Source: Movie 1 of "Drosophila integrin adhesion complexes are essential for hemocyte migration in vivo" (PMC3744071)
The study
The authors film hemocytes (Drosophila immune cells) of the dorsal patches, under the dorsal epidermis of living pupae, and test what integrins and other adhesion-related proteins do in their movement, using mutant clones, RNAi and laser wounds.

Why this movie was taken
It is the basic description of these cells in an unwounded control pupa (y1 v1, no knockdown), about 3 h 32 min after pupa formation (APF). Hemocytes express GFP under the hemocyte driver hmlΔ-GAL4, shown in greyscale. Panels: xy view top left, yz top right, xz bottom left; bottom right is empty except for the scale bar. Labels in the opening frame mark the cuticle side (left in yz, top in xz) and the circulating hemolymph side (right in yz, bottom in xz). Spinning disc confocal, one frame every 30 s; the printed clock appears to be h:min APF (last frame 03:39). Many file frames are repeats. Scale bar 10 µm in all dimensions.

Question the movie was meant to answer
What shape do control dorsal patch hemocytes have at this stage, and do their shapes or positions change over time, seen in all three dimensions?

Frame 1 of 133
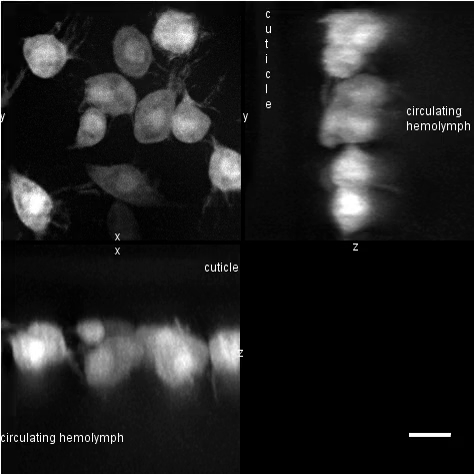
Dorsal patch hemocytes, mostly macrophage-like plasmatocytes, lie here beneath the pupa's unlabelled dorsal epidermis, with the cuticle beyond it and circulating hemolymph on their other side. In Drosophila's open circulation, such cells can either float with the hemolymph or stay attached to tissue. From other work, plasmatocytes engulf debris and microbes and gather at wounds. The ecdysone surge, which peaks at puparium formation (PMC3863427), some hours before this view, turns the almost immotile larval patches into cells that migrate under the epidermis and have largely dispersed by 4 h APF (PMC3812043). Integrins, which couple extracellular matrix to the actin cytoskeleton, are candidates for holding or moving them. This unwounded control sets the baseline: what shape the cells have, and whether they change shape or position.

At about 3.5 h APF, the hemocytes form a loose, roughly single-layered sheet with small clusters; in side view a small cell lies on the cuticle side of a larger one. Their bodies are round, teardrop or spindle-shaped, about 10 µm across, and stand thick rather than flattened, though axial blur exaggerates their height. Many extend thin, sometimes branched processes, often from one side, and a few of these point toward the hemolymph. The processes probably probe or grip neighbours and matrix, but one frame cannot show whether they are moving. Differences in GFP brightness probably reflect driver activity as well as depth.

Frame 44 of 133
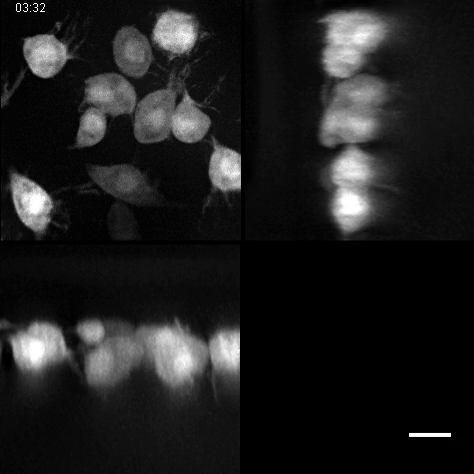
The hemocytes show no change because this is still the opening time point, 3 h 32 min APF. Every cell body and even the finest process matches in all three views, so the recording is being held on one image. This stillness therefore says nothing yet about whether the cells are stably attached or motile. Living actin-based processes would probably shift at least slightly within one 30 s interval, so they should be the first place to look for activity once the clock advances.

The held view does show some internal structure. Several hemocytes have a brighter rounded central zone, probably the nucleus, where free GFP often collects, or simply the thickest part of the cell. Some also contain small dark patches that exclude GFP; these may be vacuoles or phagosomes, as expected of plasmatocytes, but nothing here labels them.

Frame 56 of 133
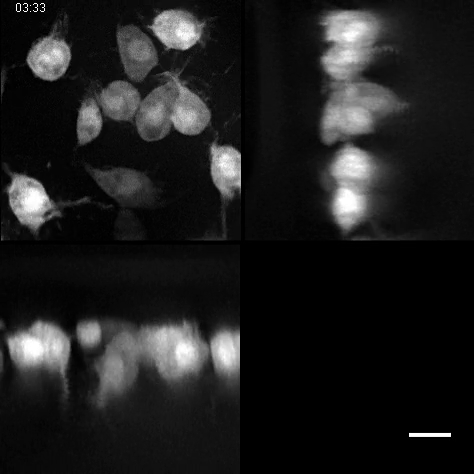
The hemocytes are actively remodelling: within about a minute, several change outline and most rearrange their fine processes. The clearest case is the broad cell beside the small teardrop cell. Its edge next to the small cell pulls in about 4 µm, so the two nearly part, and it narrows and rounds in face view. In both side views it tapers about 3 µm further toward the hemolymph, so it is stretching along depth rather than simply rounding up. Its bright centre, probably the nucleus, shifts about 5 µm toward the neighbouring pair. The small cell becomes a spindle, and the dim cell above the cluster turns from oval to angular.

Because neighbours change differently, a shared body movement cannot explain this. Local actin assembly and actomyosin contraction probably drive it, though hemolymph flow may wave the free processes.

Processes turn over unevenly: the upper outer cell loses most of its side-facing ones and keeps a tuft at one end, whereas the process bridging toward the dim spindle cell persists. Lasting contacts like this may be adhesive. Most other bodies shift only about 1–2 µm, so active shape change does not yet mean migration.

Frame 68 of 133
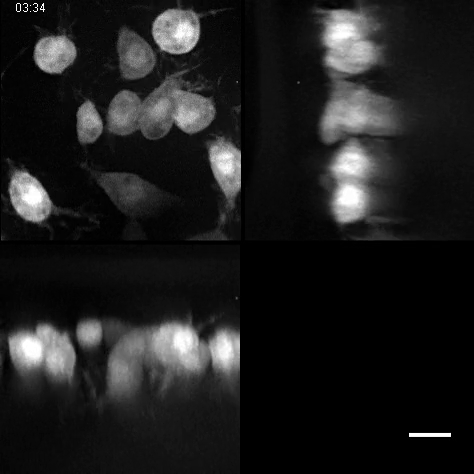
The hemocytes keep reshaping in all three dimensions without settling on one form or moving off together. The broad cell beside the small spindle withdraws its tapered tip and becomes a blunt column, still reaching toward the hemolymph. Its face-view outline shifts about 3 µm and turns oval as it swings toward the neighbouring pair, so some of this displacement is probably deformation rather than migration.

The upper outer cell's long hemolymph-facing process disappears while its body lies slightly deeper. The body may have taken up the process or followed it, but overlapping cells blur this in side view. The brightest upper cell loses most side processes and rounds up, probably through cortical contraction or released grip, while its neighbours in the pair spread a wedge-shaped protrusion bearing straight spikes.

The process toward the dim spindle cell, which I suggested might be a lasting contact, now frays and shortens. The spindle's tip toward the small cell stays put, making it a better candidate for an anchor.

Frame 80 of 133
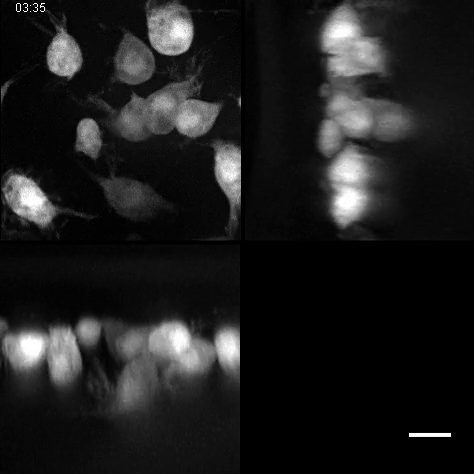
The hemocytes now change place as well as shape, though each keeps its own direction. The small cell withdraws its processes on the far side, rounds up, then lengthens again about 4 µm nearer the dim spindle cell, staying at the cuticle-side level. That sequence fits a crawling step of release, contraction and re-extension, but the spindle cell's tip, my candidate anchor, could also be pulling it. The spindle cell adds a fine branch near that tip.

The broad cell's deep, ovoid body shifts about 2–3 µm and now overlaps its neighbour in face view while reaching about 3 µm closer to the hemolymph. Because the shift continues in the same direction, part of its earlier movement was probably displacement as well as deformation. It also sprouts spiky processes on its free side, so it remains protrusive.

The upper outer cell shifts about 2 µm and becomes a teardrop with a terminal tuft; the brightest upper cell loses its roundness. Their rounding was therefore brief, consistent with repeated cycles of cortical contraction and re-spreading.

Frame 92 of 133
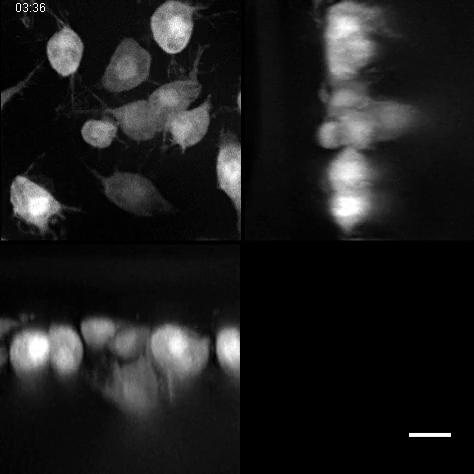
The hemocytes keep changing direction, as cells probing in place would. The small cell first sprouts short processes toward the broad cell, then rounds and swings its long axis that way, shifting about 2–3 µm while staying at cuticle-side level. The dim spindle cell's tip remains in position but loses its fine branch, so my suggestion that this tip was pulling the small cell now looks less likely. New protrusions leading the turn fit active steering, though pulling by an unseen contact remains possible.

The upper outer cell switches the side from which it reaches: it first gathers a ragged tuft on its opposite end, then casts out straight, thin processes several micrometres long while shortening along depth. Local actin assembly probably builds these as contractile cortex reshapes the body. The broad cell reaches its deepest point midway, about 7 µm nearer the hemolymph than at the start, then stops advancing. Its free-side process lengthens and crosses one of the upper outer cell's processes in face view; overlap alone cannot establish contact. One cell of the neighbouring pair shifts its pointed tip and grows spikes elsewhere, while the spindle body barely changes, so activity differs between cells.

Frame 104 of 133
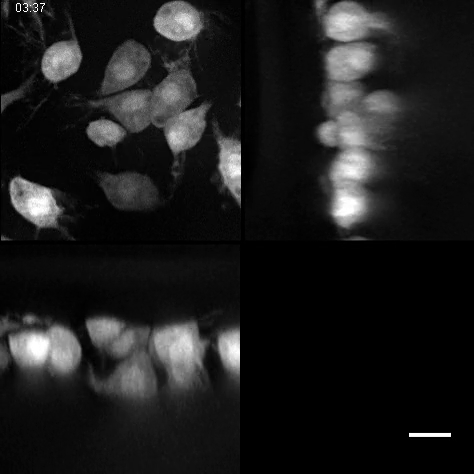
The hemocytes exchange long reach for compact bodies, and even the quiet ones join in. The broad cell pulls its deep end back about 3 µm from the hemolymph side while keeping its free-side process, now a curved foot in side view. It therefore reverses its earlier push deeper, probably by cortical contraction, though release of a hidden grip could do the same.

The brighter cell of the neighbouring pair first puts out a stout, ragged protrusion, then draws it into a thin, irregular strand about 12 µm long, curving toward the dim spindle cell. The spindle meanwhile loses its tapered far end, and the tip I proposed as an anchor shortens and blunts, so that hold was at most temporary. Whether the strand touches it is unclear.

The small cell rounds against the broad cell in face view, then lengthens again with a thin process toward the spindle. The upper outer cell exchanges its straight processes for a long thin one on another side and new ones at its opposite end, shifting about 2–3 µm. The brightest upper cell draws its lower edge back about 3 µm from the cluster. Such uncoordinated changes favour individual probing over shared, directed migration.

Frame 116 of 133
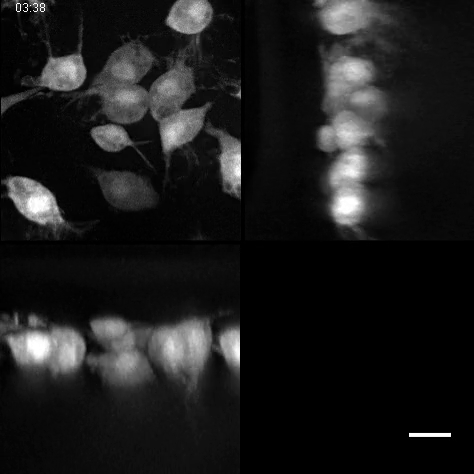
The hemocytes rebuild processes in new directions while the broad cell continues retreating from the hemolymph. Its deep body rises another 3–4 µm toward the cuticle side and rounds, as its curved foot shortens to a knob and its face-view process frays into fine spikes. It also shifts 2–3 µm toward the dim cell above, overlapping it in face view. This looks like contraction after a grip was released.

The small cell's process first bends, then becomes a straight fork about 8 µm long within roughly a minute, fast enough for actin-driven extension. The pair cell's strand first meets the spindle's far end in face view, then thins, straightens and ends short of it, so any contact was brief; new spikes sprout beside its base.

The upper outer cell has a flat edge drawn into two corners, each with a straight process, and shifts about 3 µm away from them, which suggests tension on attached tips, though the attachments are unseen. It also puts out a ragged, lobed protrusion on its outer side, beside a thick process from a cell outside the field. The brightest upper cell moves about 3 µm away from the cluster. The dim cell spreads from a smooth teardrop into a spiky-edged form.

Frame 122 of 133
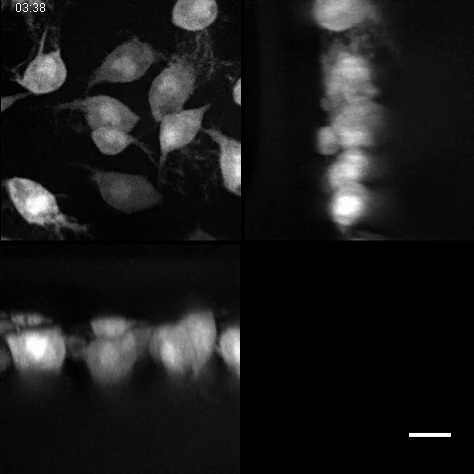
The cluster loosens as hemocytes change neighbours, so their close associations are not lasting. Within about 30 s, the broad cell slides some 5 µm sideways, away from the neighbouring pair and the dim cell above. It becomes angular, with a process leading in roughly the direction of travel and a corner behind. That polarity fits crawling by front extension and rear contraction, though a pull on the process could do the same. It now sits partly beneath the small cell, its first neighbour, on the hemolymph side, so the two meet at different depths. The dim cell meanwhile tapers to a smooth point.

The upper outer cell shifts about 4–5 µm outward, toward the side where it had put out its ragged protrusion, now a thin-walled, pointed corner. Its other two corners draw closer and their flat edge shortens. A protrusion that precedes the move in the same direction points to front-led crawling more than to recoil after one tip releases, although pulling on the neighbouring thick process is possible.

The brightest upper cell moves another 1–2 µm away from the cluster, partly out of view. The small cell loses one fork branch, confirming the fork as a brief probe, while the spindle body barely changes.

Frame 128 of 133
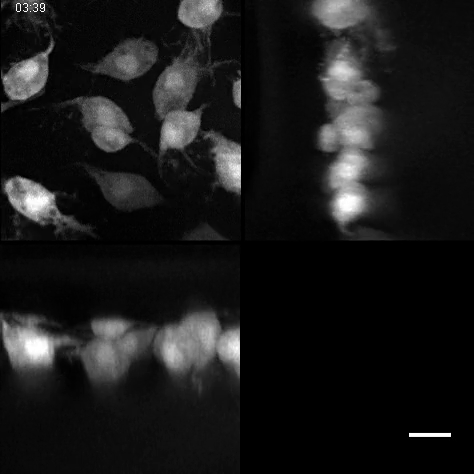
Hemocyte movement stays uneven as the recording closes: the upper outer cell travels while most of its neighbours mostly remodel in place. In about 30 s it moves another 4–5 µm outward, taking up the place of its outer-side protrusion, and becomes a teardrop trailing one bent process from the opposite side. The body filling in behind a protrusion fits front-led crawling. The bend in the trailing process argues against strong tension there now.

The broad cell slows to about 1 µm while its rear corner retracts and its thin leading process lengthens, which better fits rear contraction after a crawling step. The dim cell above swings its point around and becomes a teardrop. The brighter pair cell rounds and sends out a new straight spike. The brightest upper cell continues outward by 1–2 µm, in a different direction from the upper outer cell.

The small cell and spindle barely move. In about seven minutes, these control cells have changed shape and position individually, with no shared direction, as expected from the random migration reported for unwounded pupae of this age (PMC3812043).

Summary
Dorsal patch hemocytes are GFP-expressing, macrophage-like cells beneath the epidermis. They probably reshape through actin assembly, cortical contraction and changing adhesion, though none of these is labelled. At 3:32 APF they form a loose layer of thick, rounded, teardrop or spindle-shaped bodies with fine, often branched processes. By 3:33 outlines and processes are changing while most bodies move little. The broad cell pushes toward the hemolymph, reaching about 7 µm past its starting depth between 3:35 and 3:36. By then the small cell has turned toward it and the upper outer cell casts out straight processes. By 3:38 the broad cell has retreated toward the cuticle side, the small cell has extended a fork, and the upper outer cell has two drawn-out corners and a ragged protrusion on its outer side. By 3:39 the upper outer cell has moved about 9 µm in that outward direction, the broad cell has slid partly beneath the small one, and the brightest upper cell has moved steadily away from the cluster and partly out of view. The spindle and the lower outer bright cell keep nearly the same place, though both rearrange processes. The cells act individually, without flattening into sheets.

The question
The movie answers this clearly for the hemocytes in one pupa over about seven minutes. Control hemocytes are thick in depth, with round, teardrop, spindle or angular bodies and thin, uneven processes (frame 1). Shapes change in all three views: frames 1 and 56 show early remodelling, and frames 56, 86 and 116 show the broad cell extending deep and withdrawing. Positions also change, unevenly: between frames 116 and 128, about one minute, the upper outer cell moves about 9 µm, while the spindle ends within about 2 µm of its start. There is no shared direction, which agrees with random migration reported for unwounded pupae (PMC3812043). Axial blur limits exact height, and the movie does not show how motility depends on integrins or changes later.

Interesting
1. The broad cell reaches toward the hemolymph, then returns (frames 56–116). This could be sampling of the hemolymph or an aborted detachment. I am confident of the excursion, not its purpose. Longer recordings could count cells leaving or joining the patch, with fluorescent beads tracking hemolymph flow.

2. Motility differs sharply between neighbours: the spindle and lower outer cell hold position while others travel. They may adhere more strongly or be in different states. Seven minutes may only catch a pause, but in the paper's longer control movies (about 28 minutes) some tracked cells also stay within about 10 µm while others cover tens of micrometres. I am confident of the difference, not its cause. Track many cells for an hour alongside tagged talin or integrin.

3. The upper outer cell puts out a ragged protrusion just before moving about 9 µm to that side (frames 116–128). It also has two drawn-out corners, which may mark tips under tension, but it travels toward the protrusion and its last trailing process is bent. I favour front-led crawling with moderate confidence; a pull on the neighbouring thick process is possible. Image labelled actin and myosin during such steps, and laser-cut single processes to measure recoil.

